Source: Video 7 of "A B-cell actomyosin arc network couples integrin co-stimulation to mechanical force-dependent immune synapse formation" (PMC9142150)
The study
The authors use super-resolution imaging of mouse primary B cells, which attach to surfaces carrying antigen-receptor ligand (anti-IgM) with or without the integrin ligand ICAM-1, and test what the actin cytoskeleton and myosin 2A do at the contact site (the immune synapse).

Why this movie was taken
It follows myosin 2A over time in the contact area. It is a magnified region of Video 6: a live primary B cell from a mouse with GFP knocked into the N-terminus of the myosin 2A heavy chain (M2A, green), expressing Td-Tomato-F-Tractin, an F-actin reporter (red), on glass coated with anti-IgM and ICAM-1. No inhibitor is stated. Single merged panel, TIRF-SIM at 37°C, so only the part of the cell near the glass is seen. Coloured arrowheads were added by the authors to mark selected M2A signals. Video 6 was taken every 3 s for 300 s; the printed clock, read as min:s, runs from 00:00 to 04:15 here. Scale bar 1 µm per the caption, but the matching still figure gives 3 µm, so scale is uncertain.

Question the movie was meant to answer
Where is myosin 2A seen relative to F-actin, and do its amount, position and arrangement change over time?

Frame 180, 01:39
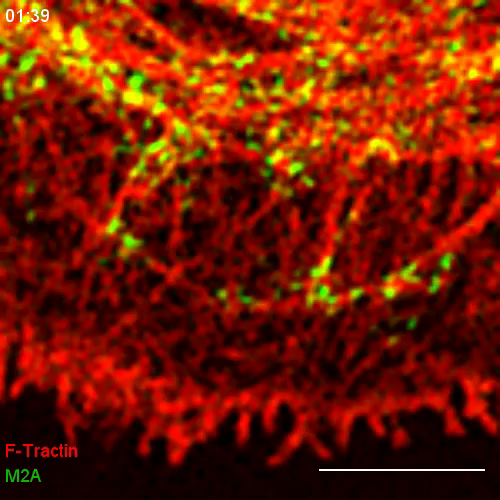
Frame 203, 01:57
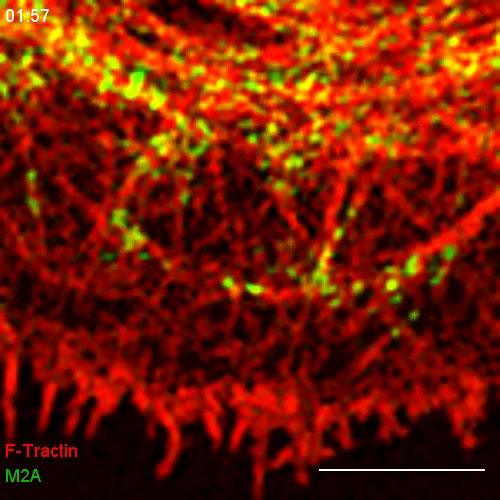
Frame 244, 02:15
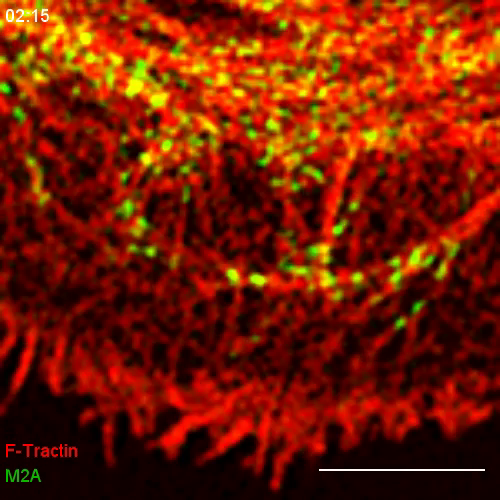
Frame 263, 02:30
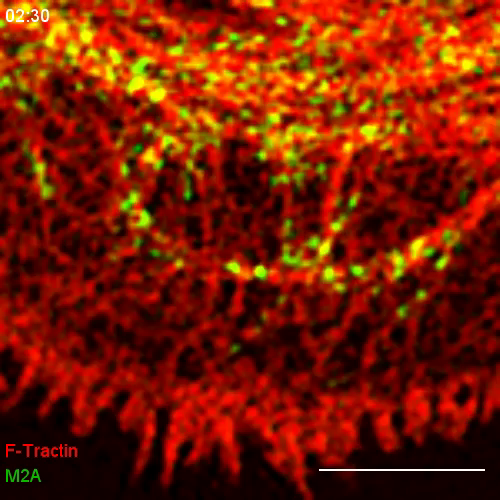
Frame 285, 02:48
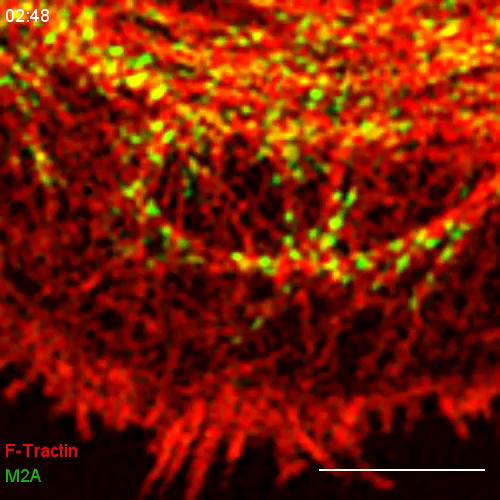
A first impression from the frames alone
The new actomyosin arc grows as a festoon hung from the inner arcs, not as a separate concentric ring. Frames: from about 01:27 a bundle joins the leftmost myosin group to an outward-pointing cusp of the old inner arc. By 02:27 myosin spots trace a curve from that cusp, through the leftmost group and the first new filament, to the right group. There the oblique cable climbs back toward the inner arcs. The outline is a lens or loop around a low-density actin window crossed by radial fibres. Known: arcs are usually drawn as concentric bundles made from radial formin filaments. Inference: the new arc may be anchored to the older arc at cusps, so tension could pass between successive arcs and set the arc's curvature and speed. The right-hand junction is close to or outside this crop, so closure there is less certain than on the left.

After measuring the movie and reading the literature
A new actomyosin arc starts joined to old
In the one new contractile arc followed, in one B cell, the right end was visibly joined to the older arc network before the middle of the arc had formed, the left end was probably joined too, and the gap between new and old arcs narrowed; whether force passes through the joins was not tested.

Not tested first: nothing here measures force, filament polarity or formin action at the joins, and no independent cell shows the event clearly (0 of 4 other movies). The claim therefore rests on one new loop in one cell.

The first reader saw a new actomyosin arc that seemed hung from older arcs. The weak point was its right end, which left the crop. I located Video 7 inside whole-cell Video 6; the scale bar comes out near 2 µm if Video 6's bar is right.

The right end is real. In Video 6 the oblique cable runs smoothly into the outer edge of the old network from about 45-69 s, and myosin gathers at the join. Within the crop its actin beat all 40 random paths at each of four times. The left end is weaker: a strut to the cusp passes the 5% level at two of four times. Between the leftmost myosin group and the centre, actin is no brighter than the mesh, and myosin spots draw the curve.

The flank came first. It stands above background bands from about 54 s, while the centre does so clearly only by 126 s. The centre starts as a faint tangential line near the dSMAC edge and condenses as myosin arrives, so it is not simply pulled out of old arcs. It moves in at 0.33 µm/min, faster than the old edge, and the window narrows from about 1.9 to 1.15 µm. That speed is a third of the published mean.

In the same cell, five other actin-poor windows shrank at one myosin threshold, four of five at another. They were picked after looking, and two myosin-poor but actin-rich regions grew. How these windows formed was not followed.

The simplest account is that myosin gathers linear filaments whose inner ends already run into old arcs. The paper says edge filaments are contiguous with arcs and new arcs merge with the larger network. Its Figure 3B shows this loop without comment. The nearest outside parallel opened is U2OS cells, where linked arcs fuse from connection points; the main T-cell paper was unavailable. What remains new is the early attachment of the flank and the narrowing window, for this loop.

So the geometry is confirmed, best on the right. That tension through cusps sets curvature and speed is untested.

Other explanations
1. Independent tangential arc that overlaps or later merges with old arcs where paths cross (about 20%). For: own tangential start; mostly concentric arcs in the A20 cell of Video 5. Against: the right flank runs smoothly into the old edge from 45-69 s to 249 s with myosin at the join. A 2D image cannot fully exclude overlap.
2. Loop drawn by eye through a mesh (about 5% for the whole loop, higher for the left lower arm). For: left lower arm at null. Against: right cable beats 40 of 40 random paths at four times; myosin tracks are coherent.
3. Tension through the cusps that sets curvature or speed, as the first reader proposed (untested; about 15%, as an addition to the best explanation). For: flank slower than centre (0.39 against 0.447 px/s), so the arc flattens. Against: small difference, equally expected from convergence; no recoil or force data.
4. Drift, focus, bleaching (unlikely): edge, old arcs and new arc move at different rates in the same frames; separate channel panels of Video 6 agree.

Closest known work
Nearest opened: the source itself, PMC9142150 (formin filaments contiguous with arcs; new arcs merge with the network). Next: PMC4714978, Tojkander 2015 (passages opened): U2OS transverse arcs form a spider-net with dorsal stress fibres and fuse during inward flow, often starting at the connection points. Same: linked arcs that come together. Different: links are adhesion-anchored dorsal fibres, not ends on older arcs in a synapse. PMC5560663 (passages opened): T-cell actomyosin arcs, summarises Murugesan 2016; no end-anchored loops in passages read. PMC5256887: abstract only. Murugesan 2016 was unavailable, so not excluded. Left as new: for one loop in one cell, the timing and place of attachment (flank joined before the centre condenses) and narrowing of the enclosed window.

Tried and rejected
Results against or unclear: left lower arm and leftward fibre at null. Left strut misses 5% at 2 of 4 times. Right flank not above the null 95th percentile at 36 s. Window areas depend on threshold; two myosin-poor but actin-rich regions grew instead (near (122,207) 66 to 212 px² by 90 s; near (222,265) 57 to 248 px² by 240 s), and total enclosed area rose late (1929 px² at 270 s) as peripheral gaps and new loops became enclosed; the five windows were chosen after seeing the data, by low actin. New arc speed, 0.33 µm/min, is about a third of the paper's mean pSMAC flow, 1.07; unexplained, may be this cell or the scale bar. Trackers: x350-390 ridge jumped between lines at 186 s, and old-edge detection at x280-320 and x400-440 jumped because radial fibres cross; neither is used. First path run gave no output. Other cells judged by eye only. No test of tension possible.

